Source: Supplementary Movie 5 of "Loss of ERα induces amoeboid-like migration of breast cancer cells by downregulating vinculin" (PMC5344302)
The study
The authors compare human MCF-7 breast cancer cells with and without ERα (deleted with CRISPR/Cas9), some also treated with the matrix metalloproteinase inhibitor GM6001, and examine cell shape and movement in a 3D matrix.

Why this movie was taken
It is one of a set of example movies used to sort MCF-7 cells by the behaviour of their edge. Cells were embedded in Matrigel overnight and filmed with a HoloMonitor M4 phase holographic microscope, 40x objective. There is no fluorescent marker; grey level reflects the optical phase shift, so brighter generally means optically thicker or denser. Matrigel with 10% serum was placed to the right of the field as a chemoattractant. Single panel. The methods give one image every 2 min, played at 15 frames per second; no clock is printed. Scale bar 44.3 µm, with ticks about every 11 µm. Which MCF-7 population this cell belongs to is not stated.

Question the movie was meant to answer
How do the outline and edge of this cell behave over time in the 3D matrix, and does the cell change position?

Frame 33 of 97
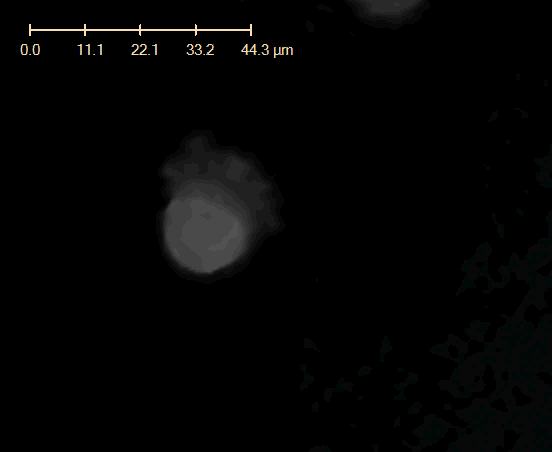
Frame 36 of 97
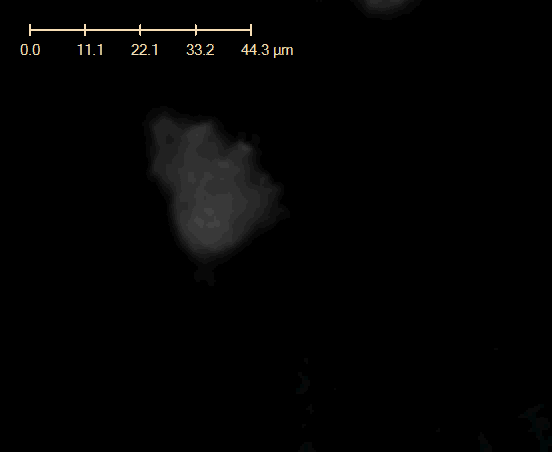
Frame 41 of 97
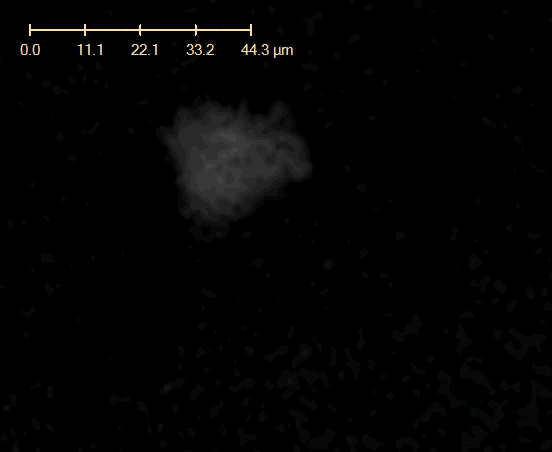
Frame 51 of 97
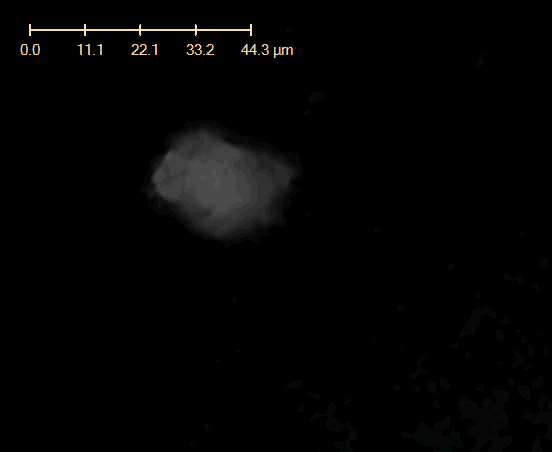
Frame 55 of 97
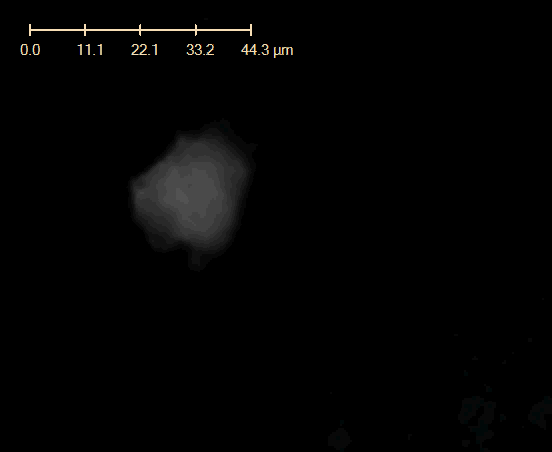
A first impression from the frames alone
One-way switch from a round, bulging cell to a flatter, ragged-edged one that never re-rounds. For about 50 min the cell is a compact ball whose short bulges come and go. Within roughly 12 min it then puts out a broad sheet, the sharp-edged dense body disappears, and the footprint grows by about a third. For the remaining 2 h bulges and lobes continue, but the early compact, optically thick ball does not return. The notes measure only a 7-12% fall in summed signal, which suggests mass is redistributed rather than lost. The wedge-shaped reconstruction failures (frames 9, 14 and a smaller one at 27) occur only in the round phase. That fits a tall, steep cell becoming lower, but it also means brightness across the switch is not a clean measurement. Persistence after a single brief sheet resembles a bistable change in adhesion or contractility more than a fluctuation. A rival explanation is that the cell reached a stiffer surface, such as the dish or a gel interface, and spread there. Nothing in the background explains the timing.

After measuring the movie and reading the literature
Round blebbing cancer cell abruptly spreads and flattens
In one film, one breast cancer cell in a gel stays a compact, bulging ball for about an hour, pushes out a broad sheet once and within about ten minutes becomes a dimmer, wider, ragged-edged cell for the remaining two hours; none of five other films shows this step, and a similar pair of shapes is already described in other cancer cells.

This is one event in one cell. What could not be tested comes first: there is no depth, raw phase or molecular marker, so cause and mechanism are open, and 0 of 5 other movies repeat it.

For about an hour (frames 1-30) the cell is a compact ball about 21 um across, with bulges of up to 3.6 um that appear on one side and then another. At frame 28 a faint veil appears. By frames 31-33 it is a broad sheet 8 um beyond the outline, while the dense ball beside it dims: core signal falls from 494k to 390k as the rest rises from 85k to 173k. By frames 36-37 ball and sheet have merged into a wider, dimmer, angular cell. Area is up 29%, peak brightness down 35-39%, solidity down from 0.98 to 0.93-0.94, lasting to frame 97; no frame from 51 on returns to the early brightness or roundness.

Could the microscope have done this? Partly. Speckled frames (34-35, 41, 44, 45) sit on the transition. Area at a higher threshold does not grow, and summed signal falls by 17-21%. Blurring a round frame by 4-5 um mimics the footprint, peak and missing signal, but makes the cell rounder (0.91), whereas the real one is more ragged (0.74), and the sheet is already resolved in clean frames. The shape change is real; its optical size is soft.

The best reading is a blebbing cell that turns pseudopodal. Contact with a firmer surface is the main alternative and may be part of it. Speed did not rise, as that reading would predict. 'One-way' and 'bistable' go beyond one event and two hours. In Movie 8, a lobed cell slowly becomes a smooth oval; Movie 10, the other film of this class, grows more ragged without dimming.

The paper uses this film as its example of 'unstable pseudopod', a rapid extension from a small region of the edge: that is the sheet. Its Figs 3 and 7 plot class shares and roundness of separate cells, not change within one cell; supplementary figure pages were not viewed. Elsewhere, phase imaging of fibrosarcoma cells in collagen already describes blebby-amoeboid cells switching to less rounded pseudopodal-amoeboid ones with lower mass density. What is left is modest: this cell, filed under one class, shows two shapes in succession.

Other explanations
(a) The cell met a firmer surface (dish or gel interface) and spread there, 0.28. For: flattening; blebbing is proposed to precede attachment and spreading. Against: footprint gain only 29% and only at low threshold, outline keeps moving, centroid wanders up to 16 um after the switch. Untested: no z data. May coexist with the best explanation.
(b) Refocus or reconstruction artefact alone, 0.05. For: speckle frames sit on the transition; a Gaussian blur of a round frame (sigma 20-26 px, 4-5 um) reproduces the area (about 11,000-12,400), unchanged grey>34 area, lower peak and the fall in summed signal. Against: blur gives circularity 0.91 and solidity 0.99, the real cell 0.65-0.83 and 0.91-0.97 in frames 51-97, with moving lobes; sheet resolved in clean frames. Partial contribution to all brightness and area numbers is likely.
(c) Mitotic-type rounding or a daughter cell re-spreading, 0.08. For: about an hour round with blebs. Against: no division or separating partner seen; earlier history unfilmed.
(d) Damage or death, 0.04. For: less summed signal. Against: vigorous edge motion for 2 h and a stable later sum (516+-19k).

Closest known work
Nearest, opened: PMC6089916, quantitative phase imaging of HT1080 cells with active RhoA in 3D collagen. Same: label-free phase, 3D gel, blebby-amoeboid cells switching to less rounded pseudopodal-amoeboid ones, less blebbing, lower mean mass density, mass flowing into the front. Differs: fibrosarcoma, induced RhoA, collagen; cells described as switching among both states. Left as new: only that one MCF-7 cell in Matrigel does this abruptly, once, with no treatment given during the film, and holds it for about 2 h.
PMC4773234 (opened): mesenchymal precursors show only blebs on seeding, later lamellipodia with blebs; 2D, populations.
PMC3443221 (opened): DIP loss or Rho-kinase inhibition turns blebbing cells mesenchymal in 3D; perturbed and fixed.
PMC7477226 (opened): a commercial holographic system with Matrigel; area, optical thickness and irregularity readouts, limited for fine protrusions. No such switch found in passages read.
PMC4328143 (abstract only): stochastic, reversible switch to stable-bleb state in zebrafish progenitors; opposite direction.
PMC4072770 (abstract only): Arp2/3 controls mesenchymal versus amoeboid protrusion in MCF10A.

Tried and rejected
Blur as a full explanation: rejected because it smooths the outline instead of roughening it; it does reproduce the area, peak and sum changes. Mass loss or conservation: neither claimable; blur alone drops thresholded sum by up to 18-19% and the display has steps of about 8 grey levels with dim signal clipped. Repeated or spliced frames: none, smallest frame-to-frame difference 0.52. Speed change: none detected. Orderly rotation of bulges before the switch: bulge angles jump without order at this frame rate. Same step in other movies by the same measure, which does find it here: 0 of 5.

